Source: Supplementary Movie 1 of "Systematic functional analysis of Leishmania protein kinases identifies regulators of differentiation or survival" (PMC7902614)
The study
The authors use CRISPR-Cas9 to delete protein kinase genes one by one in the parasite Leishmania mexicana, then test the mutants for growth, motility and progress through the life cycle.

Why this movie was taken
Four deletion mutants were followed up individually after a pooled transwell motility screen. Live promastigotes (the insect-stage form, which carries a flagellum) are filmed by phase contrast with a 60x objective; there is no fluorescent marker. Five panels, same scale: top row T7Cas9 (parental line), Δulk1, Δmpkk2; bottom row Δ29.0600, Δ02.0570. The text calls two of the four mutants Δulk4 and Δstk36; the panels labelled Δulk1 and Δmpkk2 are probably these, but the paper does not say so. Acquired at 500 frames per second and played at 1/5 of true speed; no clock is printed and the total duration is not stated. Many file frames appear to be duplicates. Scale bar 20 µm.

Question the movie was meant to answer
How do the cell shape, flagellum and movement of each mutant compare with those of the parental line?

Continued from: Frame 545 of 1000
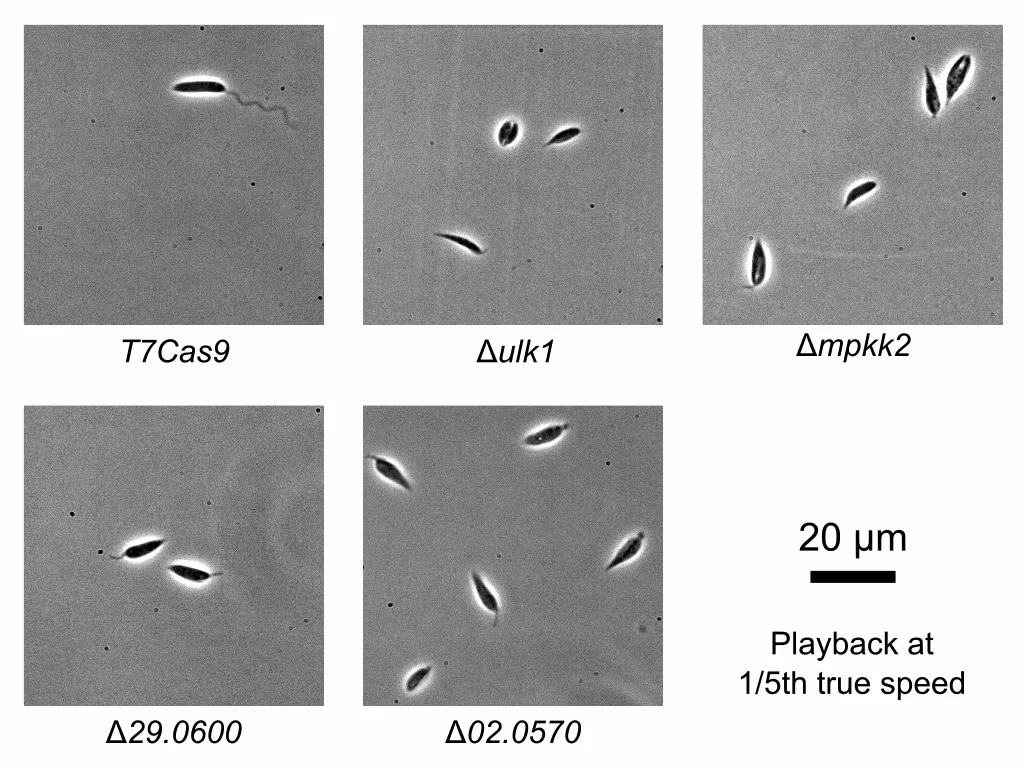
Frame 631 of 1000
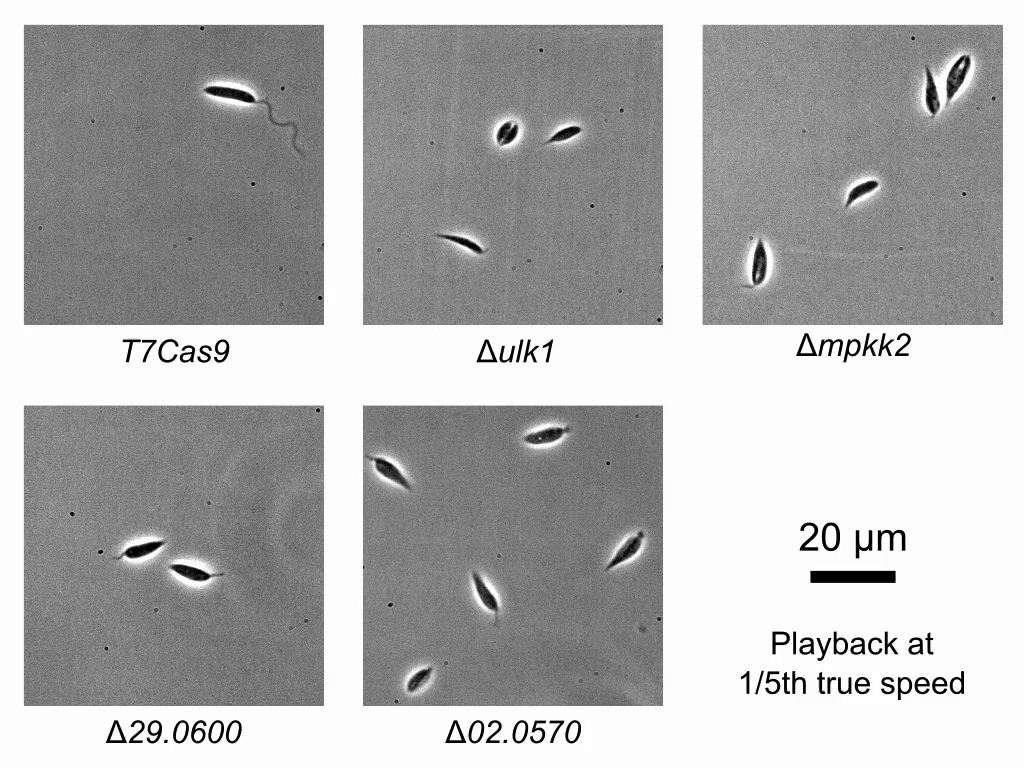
The parental flagellum keeps driving tip-to-base bends, about ten this time, and T7Cas9 advances about 7 µm in fairly even steps. The body turns less than before, only about 10° averaged over beats, and one large stroke interrupts it. At about frames 599–613 a deep bend on the turning side travels down to the base; the body swings nearly 20° the opposite way, then about 30° back as the bend passes. With inertia negligible, a bend arriving at the base must turn the body against it. The flagellum's mean line turns somewhat further, so its average angle to the body widens from about 27° toward 35°. A biased beat still explains the consistent side. The path lies between the two axes, nearer the body's.

The second Δ29.0600 flagellum makes a stroke of about 45°, while its neighbour's stays still. One Δ02.0570 projection swings by nearly 90° and returns, but takes about 60–70 file frames and looks short while upright, so rolling or weak bending could explain it. No mutant gains ground, and Δulk1 and Δmpkk2 cells show no clear beating.

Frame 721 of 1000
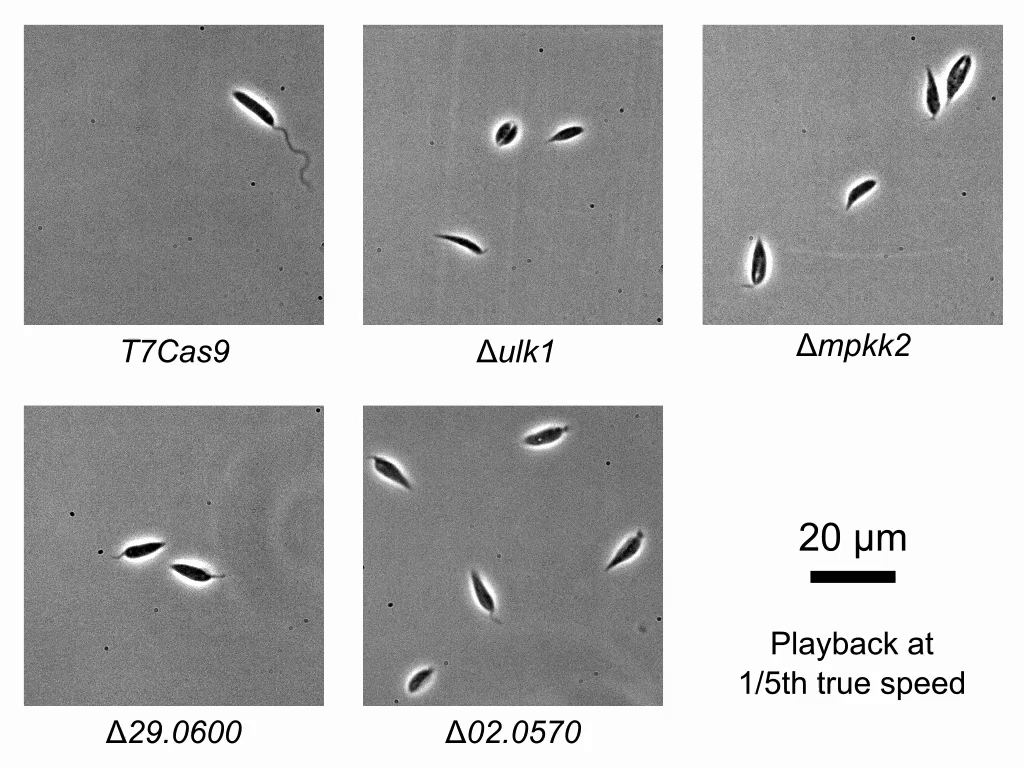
The parental cell keeps turning to its usual side, now by about 23° averaged over beats, while T7Cas9 advances about 6–7 µm flagellum-first in about ten tip-to-base beats. Early in the interval, at about frames 637–643, another large bend reaches the base and throws the body some 20° the opposite way before it swings back; the cell almost stops for about one beat. The flagellum's mean line turns by nearly the same total as the body, and the average angle between them widens to almost 40° around this stroke and then settles near 30°. Body and flagellum therefore turn together, and large momentary differences belong to single strokes. A beat asymmetry whose strength varies would explain both the steady turn and these occasional exaggerated bends.

The second Δ29.0600 flagellum makes small swings of about 15–20°, and its neighbour's is still. The central Δ02.0570 stub redirects slightly, through weak bending or a focus shift. One Δulk1 cell has a fine hooked tip, possibly a very short flagellum, with no visible beat. The mutants still make no headway.

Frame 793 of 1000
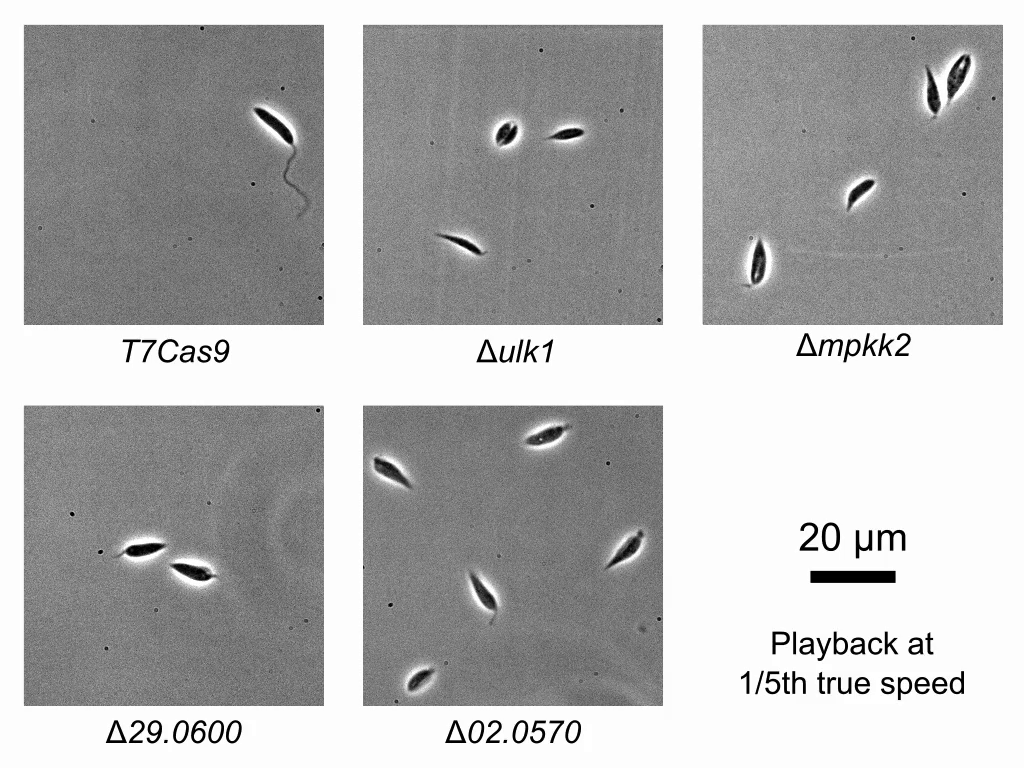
The parental axoneme keeps pulling T7Cas9 forward, about 6 µm in about nine tip-to-base beats, and the heading turns a further 14° or so to the usual side. The turn pauses early in the interval and then resumes. Within each beat the body rocks by about 12°, often opposite to the flagellum; as this interval ends the flagellum is caught about 50° to the usual side of the body axis, one extreme of its stroke. Opposite rotation is what torque balance predicts: with inertia negligible, a flagellum bending sharply at its base must turn the body the other way. Averaged over beats, the angle between them stays near 30–35°, so the flagellum is not steadily drawing ahead of the body.

The central Δ02.0570 stub redirects again, slowly, which fits weak bending or slight rolling. The second Δ29.0600 flagellum makes a last small stroke and then goes quiet, shortening from view as it lies partly out of focus. One Δulk1 cell tilts by about 10° without advancing, a change small enough for Brownian rocking. Δmpkk2 cells stay essentially still.

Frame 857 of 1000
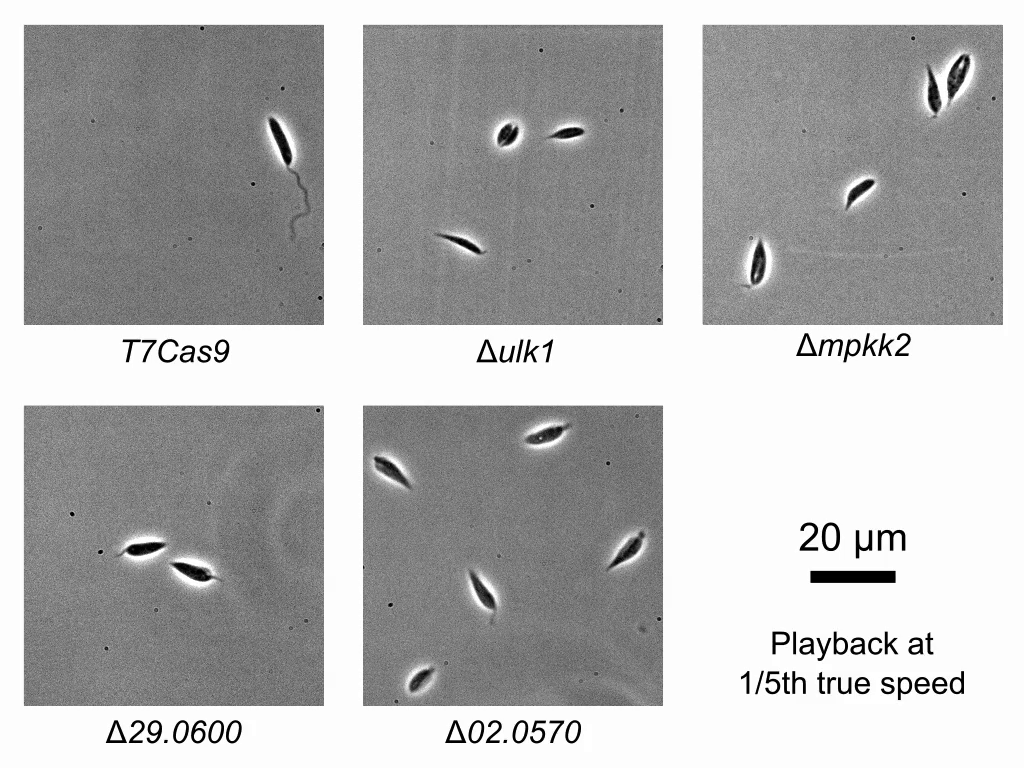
The parental cell slows while its axoneme goes on beating. T7Cas9 advances only about 4 µm in about nine tip-to-base beats, roughly 0.5 µm per beat, where earlier intervals mostly gave 0.6–1 µm. Its bends are rather shallow in the first part of the interval, which would push less fluid, and progress is slowest there. The heading turns by about 15° to the usual side, averaged over beats, and rocking is about 11° per beat. The flagellum's mean line turns a little less, so its average angle to the body eases from just over 30° to about 25°. That is a small change beside the swings within each beat, where the angle can fall almost to zero as a bend passes the base. The turn therefore continues much as before, even at reduced thrust.

The second Δ29.0600 flagellum is quiet but visible again, so its earlier shortening was probably loss of focus or rolling rather than a real change in length. No mutant gains ground: the central Δ02.0570 stub shifts only slightly, and Δulk1 and Δmpkk2 cells show no clear beating.

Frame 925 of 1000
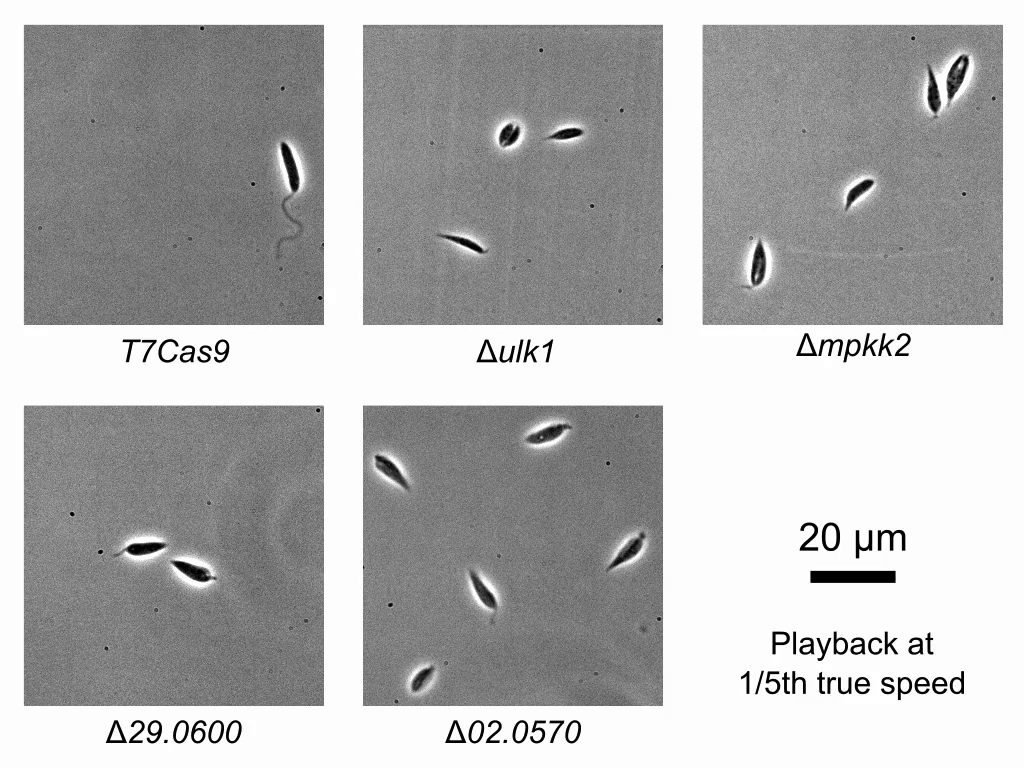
The parental cell speeds up again as its bends deepen. T7Cas9 advances about 6–7 µm in eight to nine tip-to-base beats, and more than half of that comes in the later part of the interval, when the flagellar waves are larger. Larger bends push more fluid, so thrust probably rose with wave amplitude, the reverse of what happens when the bends flatten. The heading turns by about 16° to the usual side, most of it late, while the body rocks by about 11° per beat. The flagellum's mean line turns by a similar amount and keeps an average angle of 22–26° to the body, so the two turn together, and a maintained beat asymmetry remains the simplest explanation.

The anterior nub of one Δ02.0570 cell goes from nearly straight to hooked within about 10–15 file frames and stays so, through weak bending or rolling. The second Δ29.0600 cell's projection shortens from view again, and neither Δ29.0600 flagellum beats in this interval. No mutant advances.

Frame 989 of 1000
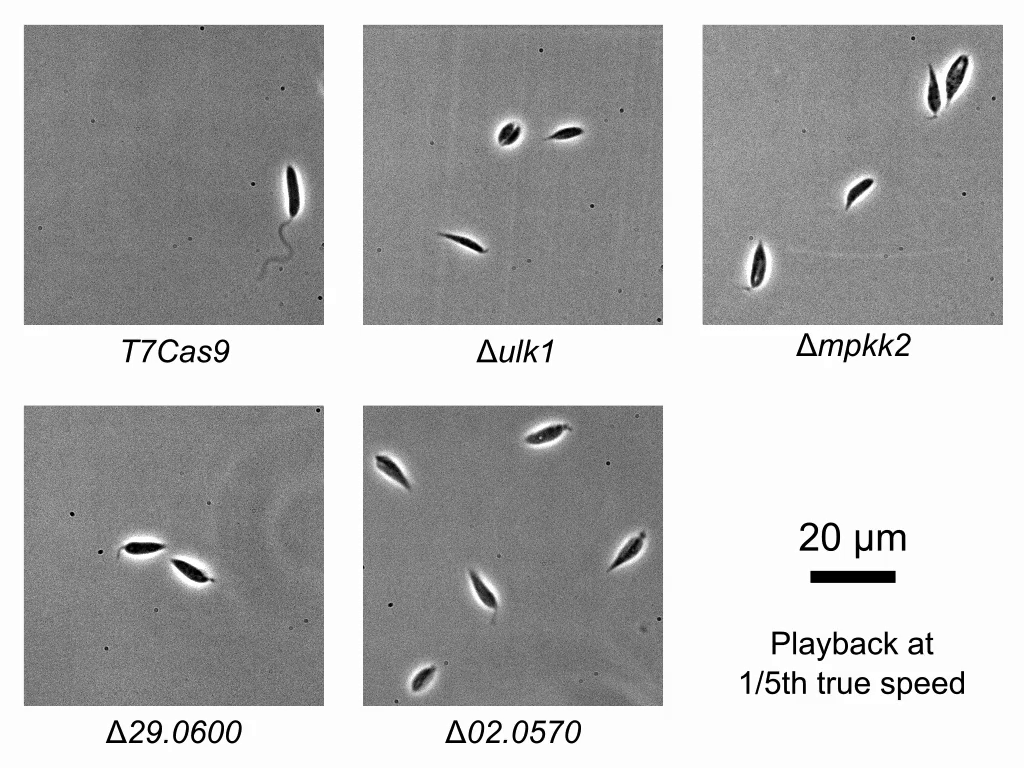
The parental axoneme keeps pulling T7Cas9 flagellum-first, about 6 µm in seven tip-to-base beats, and the body and flagellum turn together. Averaged over beats, both rotate by about 14–15° to the usual side, and the angle between them stays near 25°, while each beat rocks the body by about 11°. A maintained beat asymmetry still explains the side of the turn, though its cause cannot be seen.

The Δ29.0600 flagella become active again. The first goes from nearly straight to hooked within about 20 file frames and stays hooked; the second flicks repeatedly between pointing out clearly and shortening from view. Both bodies tilt by several degrees without advancing. Taken with their earlier fast strokes, in which each body rocked against its flagellum, this shows that these short axonemes can bend under their own power but cannot propel the cell. The other mutants barely change, and their stubs have shown only slow movements or none. Across the movie, no mutant cell shows a full-length flagellum or headway, so these kinases are probably needed to build or maintain the flagellum.

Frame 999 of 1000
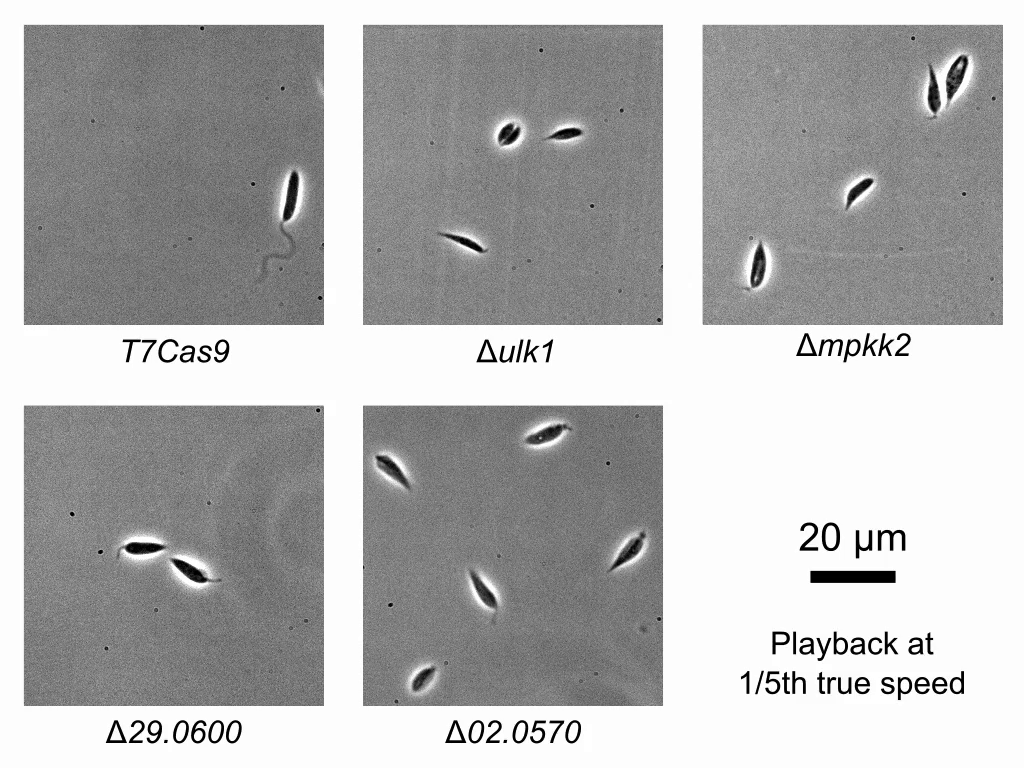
The parental flagellum completes one more tip-to-base beat, and its bends can be followed one by one. In T7Cas9 an outward bend partway along the flagellum moves to the cell body, and the opposite bend follows it. The cell advances about 1 µm over this single beat. The body rocks as the bends reach its base: it first swings a few degrees away from the usual side, then nearly 20° back toward it at the end, while the flagellum swings in the opposite sense. Their angle therefore opens to about 40° and then closes to almost nothing within a few frames. This shows how much of the difference between body and flagellum belongs to a single beat; one swing cannot show a lasting turn.

The second Δ29.0600 cell's fine flagellum looks longer and straighter at the end, continuing its flicking in and out of clear view. The first stays hooked. No mutant advances, and the other three lines do not visibly change. None shows the propagating full-length wave that drives the parental cell, consistent with their lacking full-length flagella.

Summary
A Leishmania promastigote swims when its flagellum sends bends from tip to base, which pull the cell flagellum-first. The single T7Cas9 cell did this throughout, covering roughly 90–95 µm from frame 1 to 999 in some 110–120 beats, one per 8–9 file frames. No clock is printed; if it beats at the 20–25 Hz reported for this species (PMC7595685), the movie spans about 5 seconds. Each beat rocked its body by 11–18°, often against the flagellum, as torque balance requires. The rocking did not average out: the heading turned about 250° to one side, 2–3° per beat, so the path was a large arc. Averaged over beats, the flagellum lay 20–35° to that side of the body. Unusually large bends threw the body the other way near frames 450–460, 599–613 and 637–643; after the first, waves flattened and the cell slowed. No base-to-tip beat occurred.

Mutant cells made no headway. Both Δ29.0600 cells nevertheless beat their short flagella in bouts, at about half the parental rate or slower, and their bodies rocked in opposition. Stubs on Δ02.0570 cells moved only slowly. Other kinases, such as LmxMPK3, affect flagellar length in Leishmania (PMC8885694), but the movie cannot show the mechanism here.

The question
The movie answers this partly. The parental cell has a slender body about 12–13 µm long, a flagellum of about 21 µm and sustained forward swimming (frames 1, 203, 437, 793, 999). None of the 14 mutant cells shows a comparable flagellum or headway; none moves its centre by more than about 2 µm. Most have shorter spindle- or teardrop-shaped bodies. Δ29.0600 has fine, short, motile flagella (frames 45–165, 181–243, 300–400), Δ02.0570 has stubs or anterior nubs, and two Δmpkk2 cells have short stubs that do not visibly move. Δulk1 has one fine hooked tip without visible beating and no definite flagellum, plus one two-lobed cell. The contrast with the parental line is clear, but differences among mutants are uncertain because each line has only two to five cells. One parental cell cannot show normal variation, and no add-back is shown.

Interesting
The parental cell turns persistently to one side. Curved paths are normal for this species, which showed no rotation about its long axis over 1–3 s in earlier work (PMC5308837), although a few cells in another study did rotate (PMC6737910). A static bend in the beat fits the lasting offset of the flagellum, but a curved body or a nearby glass surface could also contribute. Filming many cells near each surface and in deep chambers, with three-dimensional tracking, would separate these.

The Δ29.0600 flagella are short yet motile. Their swings of 30–80° with counter-rotation of the body make active dynein bending likely, with high confidence, so the failure to swim probably comes from length rather than paralysis. Why activity comes in bouts is unknown. Electron microscopy would show whether the axoneme and paraflagellar rod are intact, and ATP depletion should stop the swings.

Remnants seem to differ: thin, beating flagella in Δ29.0600, but a knob-like anterior end on some Δ02.0570 cells and still stubs in Δmpkk2. These kinases might act at different steps, and a knob could hold accumulated transport material. Confidence is low. Measuring many cells, tagging intraflagellar transport proteins and restoring each gene would test it.

